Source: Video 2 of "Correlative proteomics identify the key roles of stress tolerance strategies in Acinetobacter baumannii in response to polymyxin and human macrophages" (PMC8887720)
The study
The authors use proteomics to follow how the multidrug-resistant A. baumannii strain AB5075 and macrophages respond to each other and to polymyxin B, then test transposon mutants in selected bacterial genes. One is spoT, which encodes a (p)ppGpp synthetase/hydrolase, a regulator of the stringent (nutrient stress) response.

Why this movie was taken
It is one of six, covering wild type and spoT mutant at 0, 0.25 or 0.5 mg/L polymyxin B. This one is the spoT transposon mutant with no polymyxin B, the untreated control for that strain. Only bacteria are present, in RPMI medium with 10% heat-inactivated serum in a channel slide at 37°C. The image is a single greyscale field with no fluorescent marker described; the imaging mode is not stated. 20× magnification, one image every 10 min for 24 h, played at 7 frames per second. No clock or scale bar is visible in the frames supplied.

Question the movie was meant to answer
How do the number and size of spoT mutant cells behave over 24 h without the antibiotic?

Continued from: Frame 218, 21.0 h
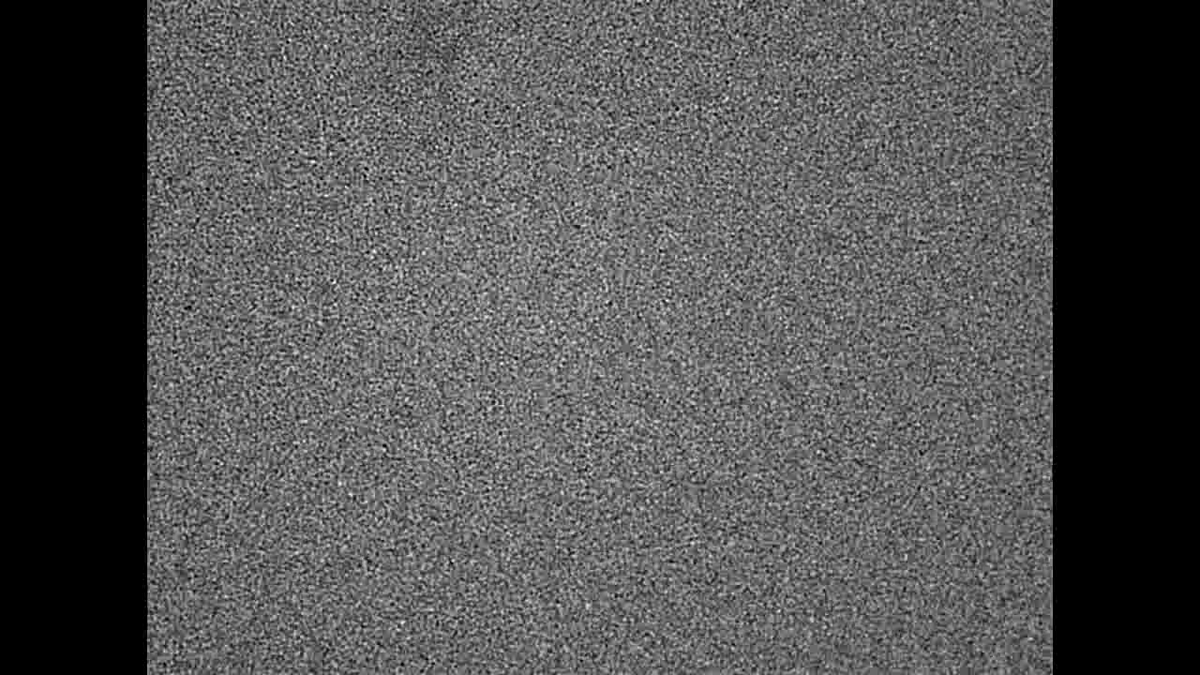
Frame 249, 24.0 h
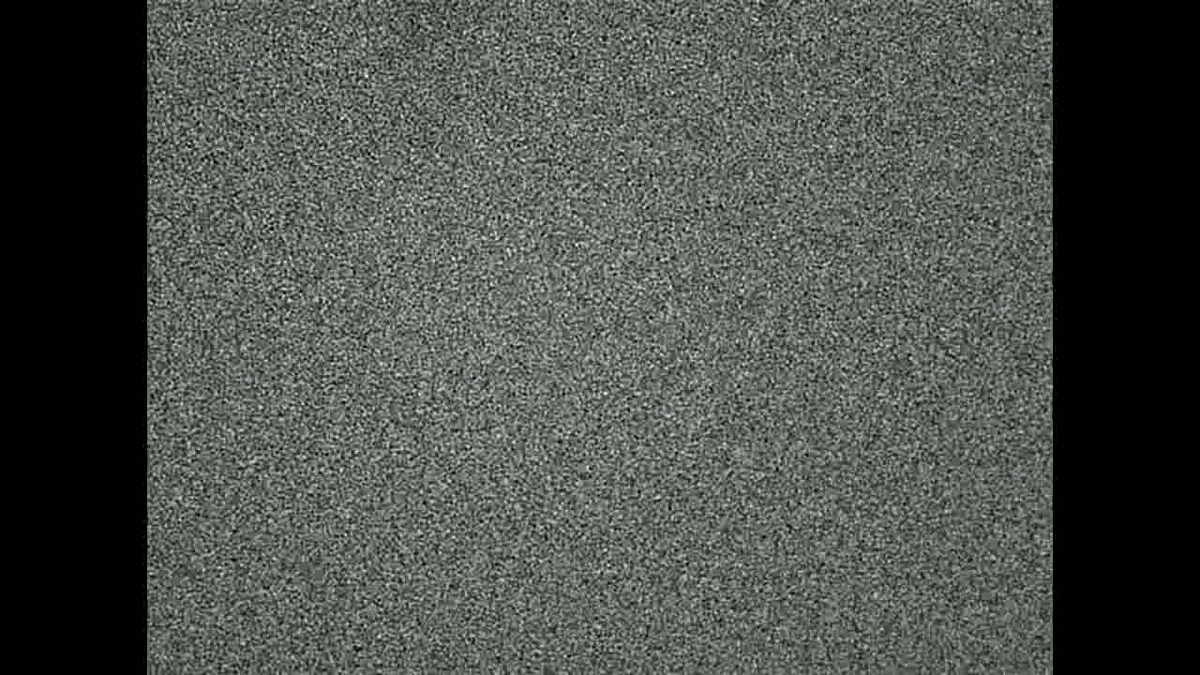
The *spoT* mutant population ends the day as a crowded, continuous layer. Light passing through falls a little further until about 21.5 h and then stays nearly level, and the dense texture changes little, so any late thickening seems to stop. Soft and crisp images alternate throughout these hours, so blurring reports neither lysis nor regrowth. No gaps, filaments or microcolonies appear, though viability remains unknown and single cells can no longer be measured.

Across 24 h, the mutant without polymyxin B multiplied quickly for the first two to three hours, then slowed markedly, with a slow gain in packing to about 9 h, little change to about 14 h and further thickening between about 15 and 21 h. Isolated cells lengthened slightly by 1.5 h, and their measured size then held while they faded, so shrinkage is not shown. Falling oxygen or nutrients probably slowed growth; whether altered (p)ppGpp contributes needs comparison with the wild type. Because cells overlap at several depths, the layer is close to visually saturated, and true stationary phase is possible but not demonstrated.

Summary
*A. baumannii* coccobacilli take up nutrients, elongate and constrict into two daughters, so number and size reflect the balance of growth and division. In this species SpoT only degrades (p)ppGpp, while RelA makes it (PMC9974481, PMC12742793), so the mutant should carry too much rather than too little. Without polymyxin B, it started as about 420 sparse, mostly single cells. In-focus cells reached about 1,570 by 1.5 h and 3,850 by 2.3 h, fastest between 1.5 and 2 h, then rose little to 3.5 h. Packing increased slowly to about 9 h and hardly changed to about 14 h. From about 15 h the layer thickened again, and between 19.8 and 21.5 h transmitted light fell by about a quarter. Late growth, settling or an imaging change could explain this; the untreated wild-type movie shows no such dimming. Declining oxygen or nutrients is the probable brake on early growth. Neighbours kept rearranging without microcolonies, suggesting weak attachment. No mass lysis appeared, and long bodies stayed rare.

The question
Partly answered. Number clearly increases: about ninefold in 2.3 h, then far more slowly. From about 4 h overlap makes the count a lower limit, because a true doubling of such a crowded layer raises distinct cells by well under half, and later by only about a fifth. A plateau is therefore not established. Size does not measurably fall: isolated cells lengthen about 10% by 1.5 h and then keep their length and width through 3.8 h while losing contrast, which makes them look tiny. Cells are close to the resolution limit, so shrinkage masked by blur cannot be excluded, and size at 24.0 h cannot be judged. Most cells do not become filaments. In the untreated wild-type movie, cells began about twice as numerous (810), increased about eightfold by 1.7 h against about sixfold here, and levelled off near 7,000, also without clear shrinkage. The mutant's early growth slowed at a lower in-focus density, but seeding and image contrast differ, so a *spoT* effect is only suggested.

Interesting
First, early growth slows sharply from about 2 h, when only some 4,000 cells are in focus. Excess (p)ppGpp could restrain growth, or daughters may accumulate above the focal plane. Confidence is high for the slower rise in focus, low for cause. Optical density and viable counts from matched inocula, (p)ppGpp measurement and *spoT* complementation would test it.

Second, rare long bodies recur between 3.8 and 12.1 h. They could be filaments or unseparated chains, marking a subpopulation with failed division or separation. Similar long bodies appear in the untreated wild type, so they are probably not specific to *spoT* loss. Membrane and DNA stains, with FtsZ imaging, would identify them, and systematic counts would compare the strains.

Third, daughters disperse rather than build microcolonies, even when crowded. Weak adhesion is likely, and two long bodies that reversed course in step suggest that medium currents or stage drift help move cells. Imaging every few seconds with fixed reference beads, then comparing wild type, the mutant, a pilus mutant and serum-free medium, would separate these explanations.

